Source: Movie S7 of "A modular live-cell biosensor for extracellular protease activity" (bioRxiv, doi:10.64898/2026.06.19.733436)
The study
The authors build genetically encoded sensors, called eNRGies, for proteases acting outside the cell, and test them in cultured human cells. The sensor spans the plasma membrane. It has mEGFP outside the cell, a cleavage site for TEV protease (TEVp), a linker and the neuregulin transmembrane segment, and the red protein FusionRed (FR) with a nuclear localisation signal inside. It is designed so that a cut outside the cell separates mEGFP from the rest, and a second cut within the membrane by the cell's own γ-secretase frees the FR part.

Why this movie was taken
Protease cutting is irreversible, so the authors followed the sensor during and long after exposure. HEK293T cells received 20 U TEVp (top row) or PBS as control (bottom row) at time 0, and were washed after 55 min. Columns: overlay (mEGFP cyan, FR magenta), mEGFP alone, FR alone. Live spinning-disk imaging; printed clock from -10 to 830 min, about 5 min per frame. Scale bars 10 µm.

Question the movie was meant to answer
Where in the cells are the mEGFP and FR signals before, during and after protease exposure, how do they change over time, and how does this compare with PBS?

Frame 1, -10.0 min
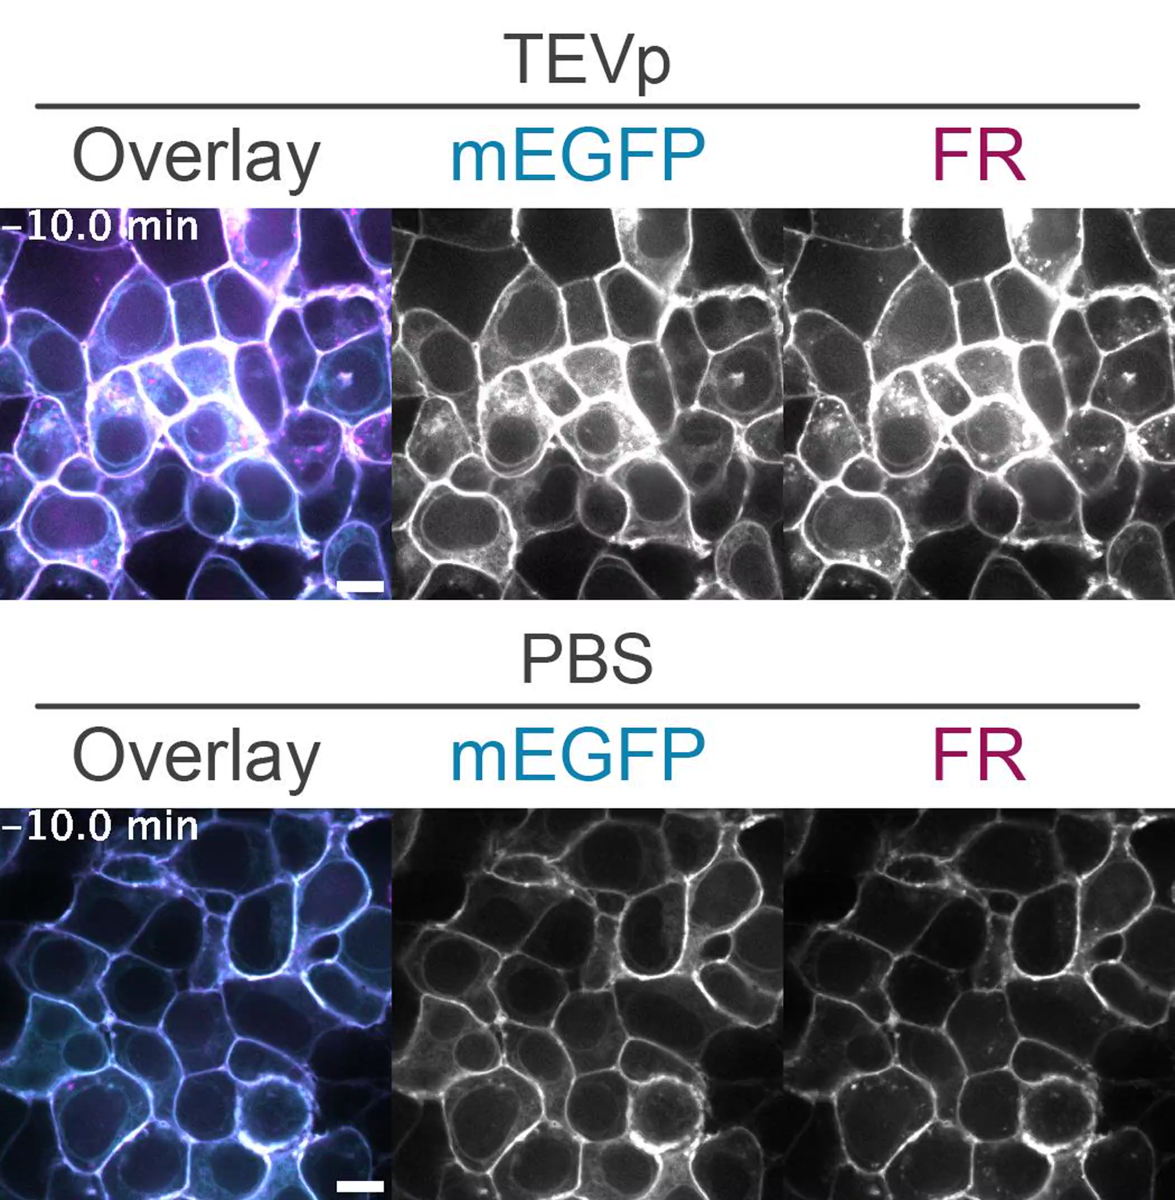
These HEK293T cells carry a protease sensor that spans the plasma membrane, holding mEGFP outside and FR with its nuclear localisation signal inside. While the sensor is intact, the transmembrane segment tethers FR and keeps it from being imported into the nucleus. TEVp should cut off the mEGFP ectodomain, leaving a short stub of the kind γ-secretase accepts, and that second cut would free FR to enter the nucleus. The experiment asks how fast each step follows a 55-min exposure, and how long the result lasts once the protease is gone while cells keep making new sensor.

Ten minutes before addition, the sensor is largely intact in both fields: mEGFP and FR trace the same cell borders, and most nuclei are dark in both. Fainter signal around nuclei and in the cytoplasm is probably sensor in the nuclear envelope, ER and Golgi, on its way to the surface and likely out of TEVp's reach. Some puncta carry FR with little mEGFP, probably endolysosomes, where acid dims mEGFP and FR tends to persist. A few nuclei in the TEVp field show weak FR, perhaps from basal cleavage or out-of-focus light. Expression varies between cells and is higher in the TEVp field, so each field is best compared with its own baseline.

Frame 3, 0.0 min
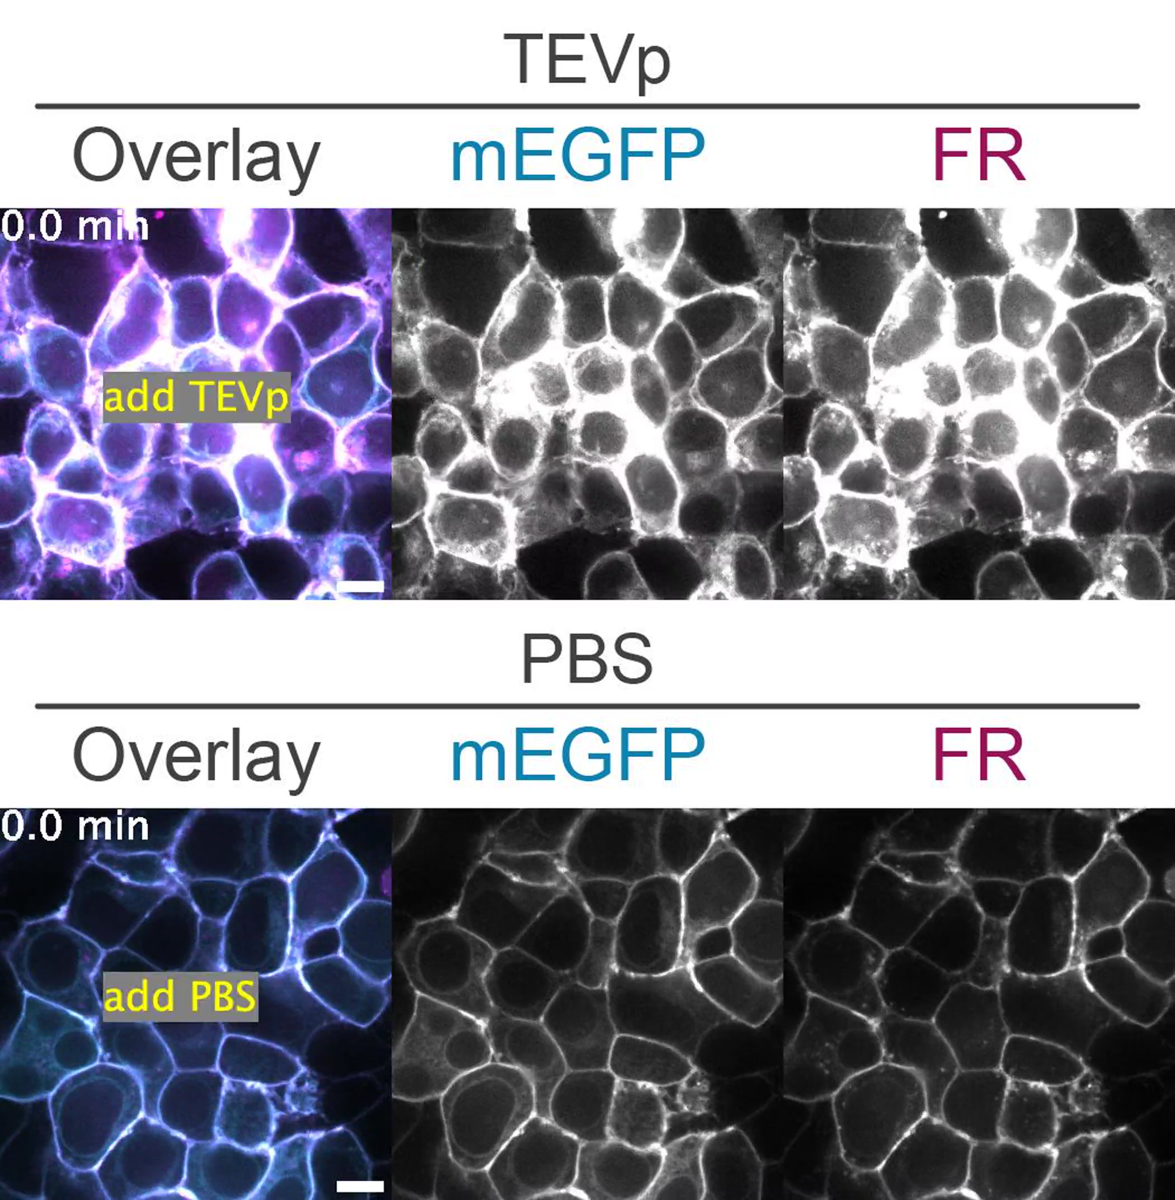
The sensor still appears largely uncut at the moment TEVp is added: mEGFP remains on the cell borders together with FR, with no selective mEGFP loss. The TEVp cells do react abruptly, however, after little change at -5 min. Several nuclear profiles shrink by about a third, cells pull in, gaps open between them and fine basal-looking protrusions appear, while mEGFP and FR both brighten. This looks like brief shrinkage, probably water loss to a more concentrated enzyme solution, with some change of focal plane. In the study's inhibitor movie, TEVp-treated cells with blocked γ-secretase contract in the same way and PBS cells do not, so the second cut is not the cause. FR rises slightly more than mEGFP, but it does so with γ-secretase blocked too, so the nuclear haze is poor evidence of FR import. This frame makes a poor intensity baseline for the TEVp field.

The PBS cells keep both markers at their borders and their nuclei dark. One of them divides: round with no nuclear outline at -10 min, it elongates with a ruffled edge at -5 min and is two bodies by 0 min, so this division began before PBS was added.

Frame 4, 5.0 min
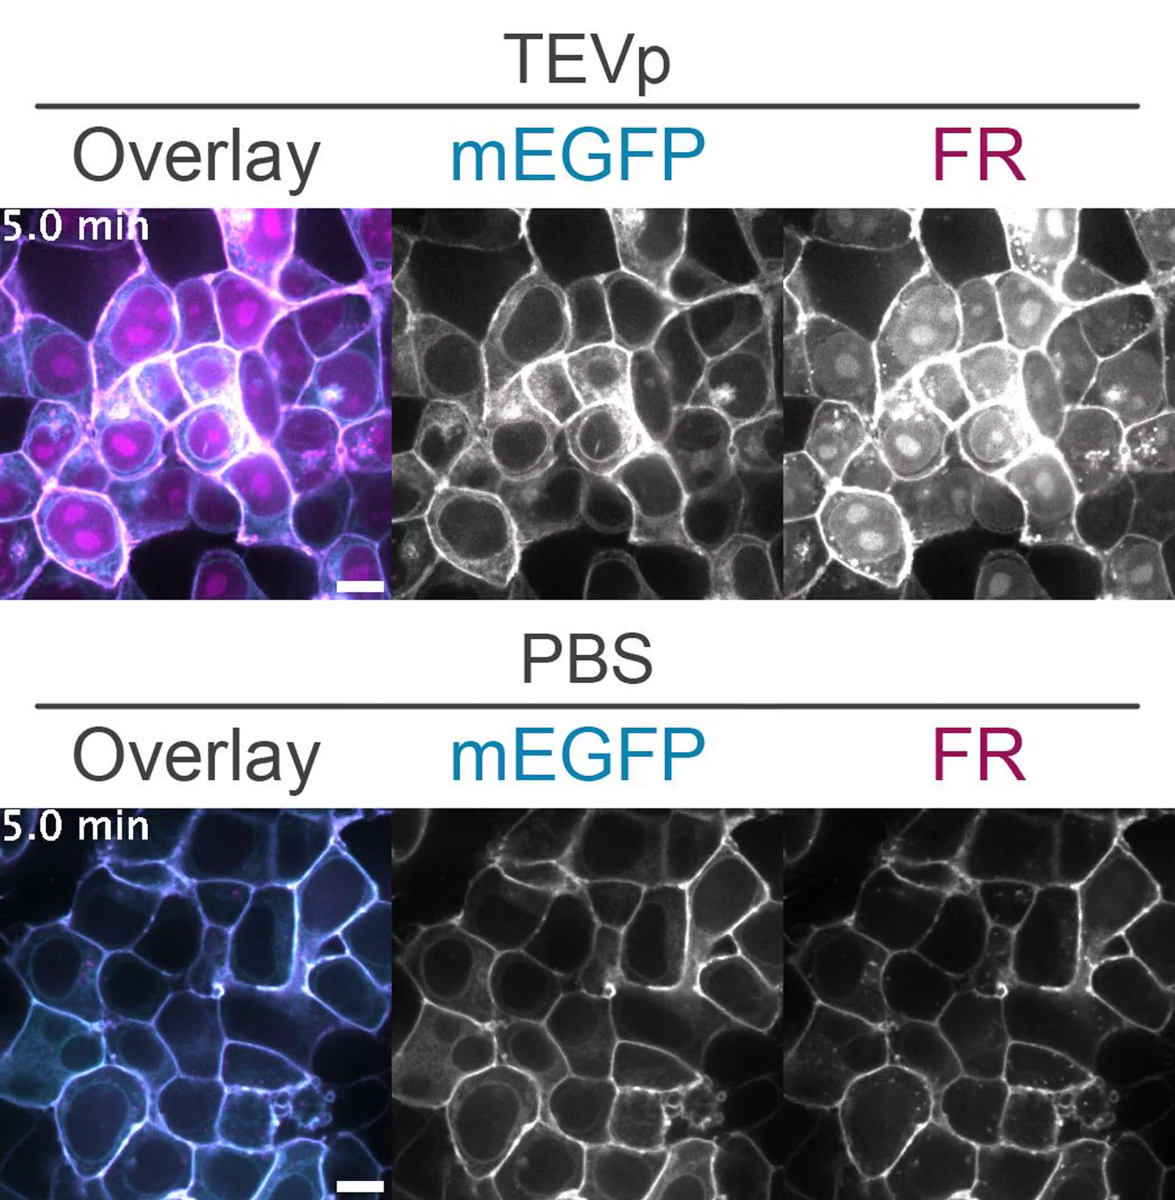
Within five minutes of TEVp addition, the cells have completed the whole relay in part of their sensor: FR now fills most nuclei while mEGFP stays out of them. This separation is what cutting predicts, unlike the joint rise at time 0. Ectodomain removal, γ-secretase cleavage and nuclear import must therefore all be fast. In the study's inhibitor movie, DAPT or Compound E keeps FR at the borders after the same dose, which supports γ-secretase as the second cutter. FR is brightest in one or a few rounded bodies per nucleus, almost certainly nucleoli, probably because its basic localisation signal binds RNA or nucleolar proteins, as basic clusters do in ribosomal protein L22 (PMC2668802).

Cutting is far from complete, since mEGFP and FR still mark the borders together. Some shed mEGFP could also be lingering in the narrow clefts between cells. The border dimming since time 0 cannot be read as cleavage alone, because the shrunken cells and nuclei have swollen back to about their earlier size. mEGFP also persists around nuclei and in a juxtanuclear, Golgi-like cluster, as expected for sensor inside the cell.

The PBS cells keep dark nuclei and doubly marked borders, so handling alone does not release FR. The smaller daughter of their dividing cell is blebbing, as cells often do while finishing division.

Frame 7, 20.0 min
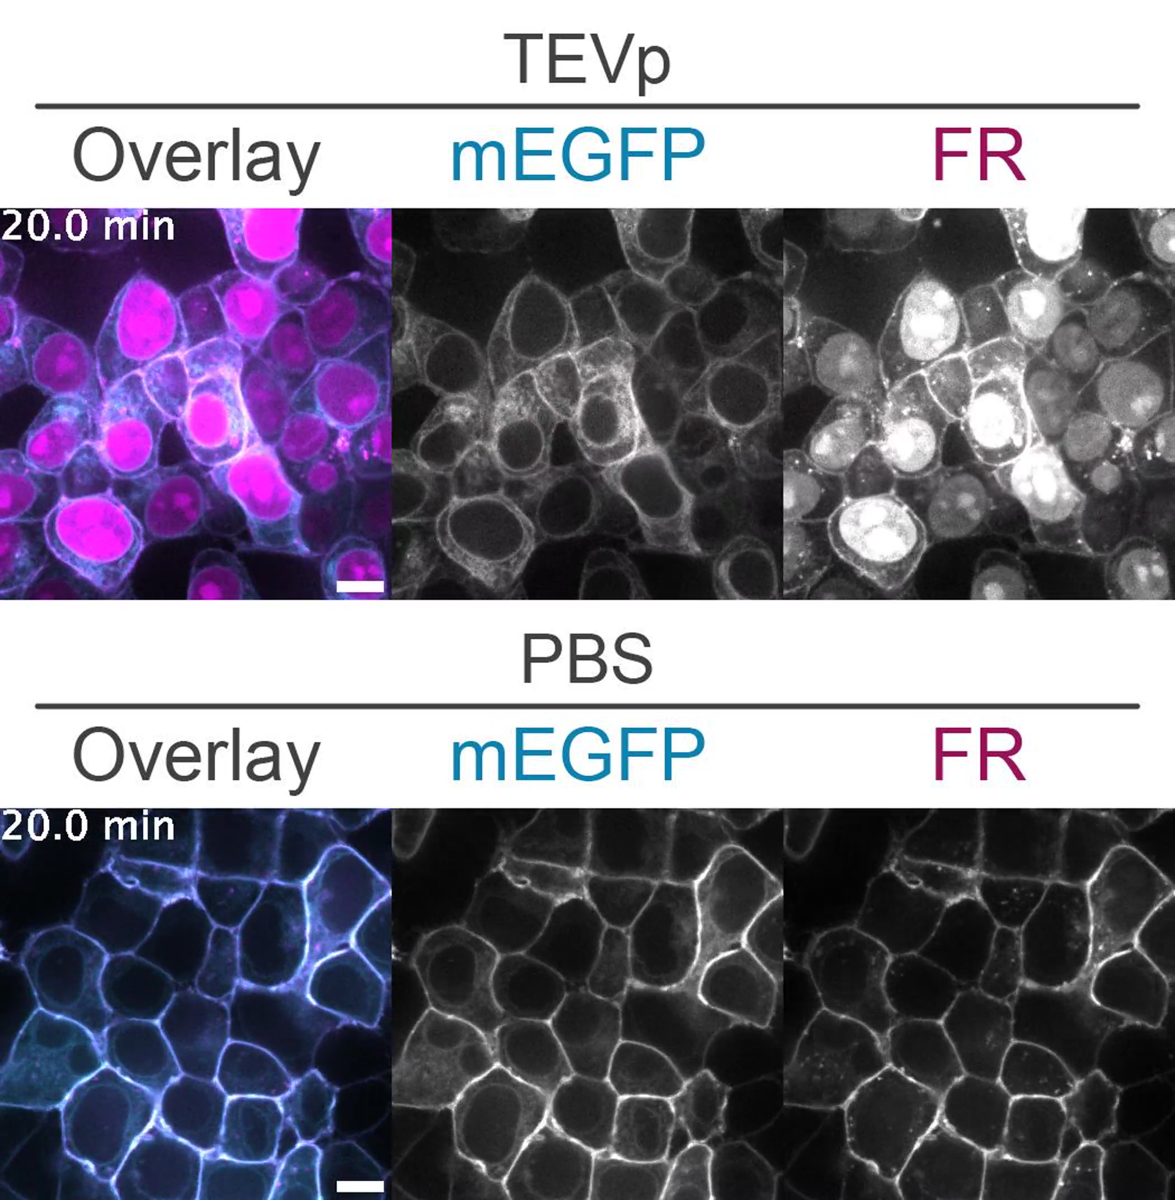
The TEVp cells are now converting most of their surface sensor into nuclear FR. Border mEGFP falls steeply by 15 min and more slowly afterwards, so cut ectodomains are diffusing out of the clefts into the medium. PBS borders stay bright, which argues against bleaching. FR also leaves the borders as nuclei brighten through 20 min, filling nucleoplasm as well as nucleoli, so import keeps pace with release. The brightest nuclei belong to strong expressers and are near display saturation, so their further rise may be hidden.

mEGFP that remains outlines the nuclear envelope and a reticular, ER-like cytoplasm, supporting an internal pool that TEVp cannot reach. One cell's Golgi-like cluster fades by 20 min; it may have exported its sensor to be cut, or drifted out of focus. Some central cells still hold FR at their borders, perhaps uncut sensor in tight contacts plus stubs awaiting γ-secretase.

PBS cells keep dark nuclei. The two daughters of the divided cell smooth their surfaces, and curved mEGFP-marked membranes inside the larger one are probably ER and re-forming envelope. Neither gains nuclear FR, so division alone does not load intact sensor's FR into nuclei.

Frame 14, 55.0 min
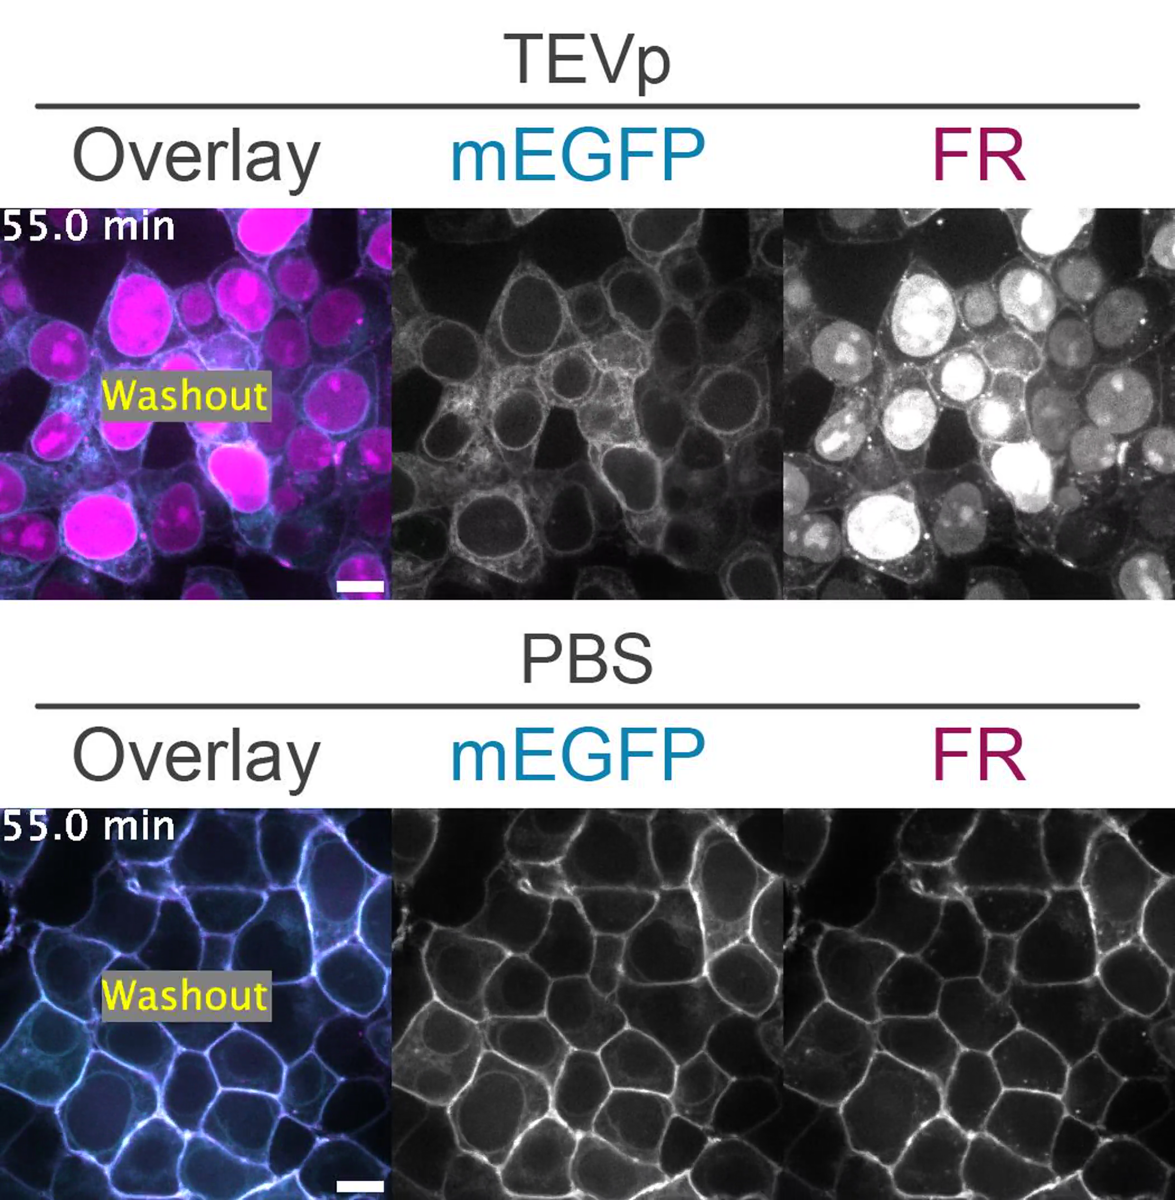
By the time the protease is washed out, the TEVp cells have used up nearly all of their accessible surface sensor. Most of the remaining border signal, including the mEGFP and FR still seen in the central cluster at 20 min, is lost by about 40 min, with little change afterwards. Those late borders therefore held sensor that could be cut, probably slowed by tight contacts or high expression. The strongest nuclei brighten until their nucleoli merge into the display ceiling, while weaker nuclei keep distinct nucleoli and change little. One central cell that looked FR-poor has a bright nucleus by 40 min, either from late release or because its nucleus moved into the focal plane, as its neighbour's nuclear profile shrinks meanwhile.

mEGFP persists in the nuclear envelope and ER-like network, a protected reserve that could resupply the surface. With TEVp present, newly delivered sensor is probably cut on arrival.

PBS cells shift slightly but keep doubly marked borders and dark nuclei.

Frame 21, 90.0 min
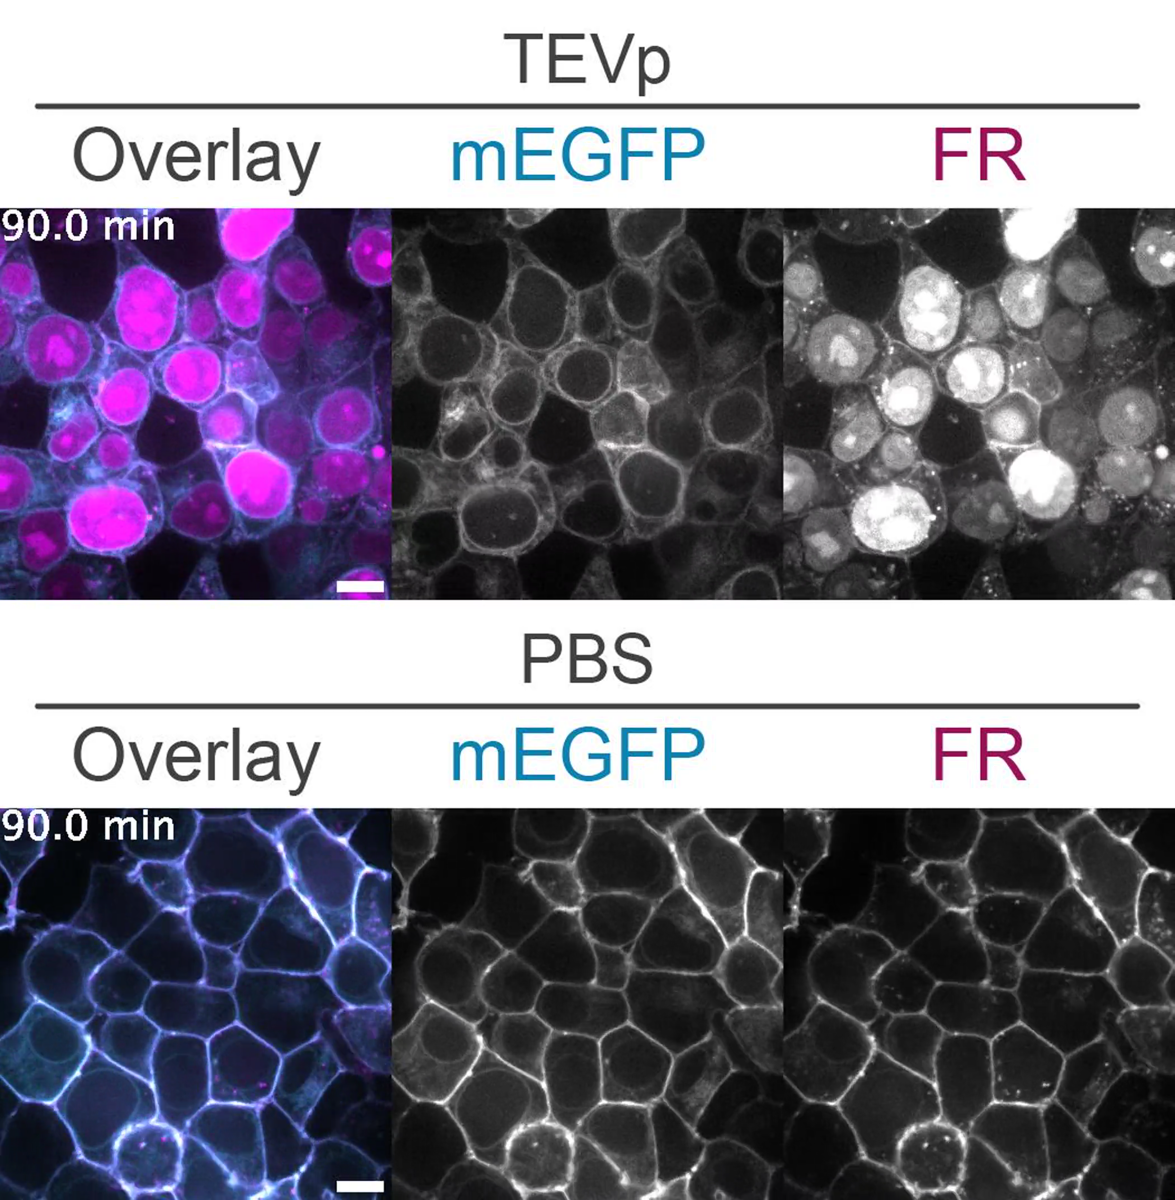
With TEVp washed away, the first local signs appear that cells are putting intact sensor back on their surface. mEGFP and FR strengthen together along contacts of the central cells, clearest from about 70 min at the junction with a strong expresser, and faint doubly marked outlines appear elsewhere. Across the field, however, border signal stays close to its low level at washout, so recovery is only beginning and shifting contacts may account for part of the local gain. Delivery from the protected internal pool and new synthesis could both supply it. The mEGFP cluster beside one nucleus also brightens, perhaps sensor in the Golgi on its way out, though this could be focus.

Nuclear FR remains as a record of the earlier cutting. Some saturated nuclei again show distinct nucleoli, so their FR may be easing slightly through turnover, dilution or bleaching. One central nucleus nearly vanishes at 60–65 min and partly returns from 70 min, too fast for FR turnover; it probably moved through the focal plane.

PBS cells keep doubly marked borders and mostly dark nuclei. One rounds up by 80 min, losing its visible nuclear outline, probably entering mitosis.

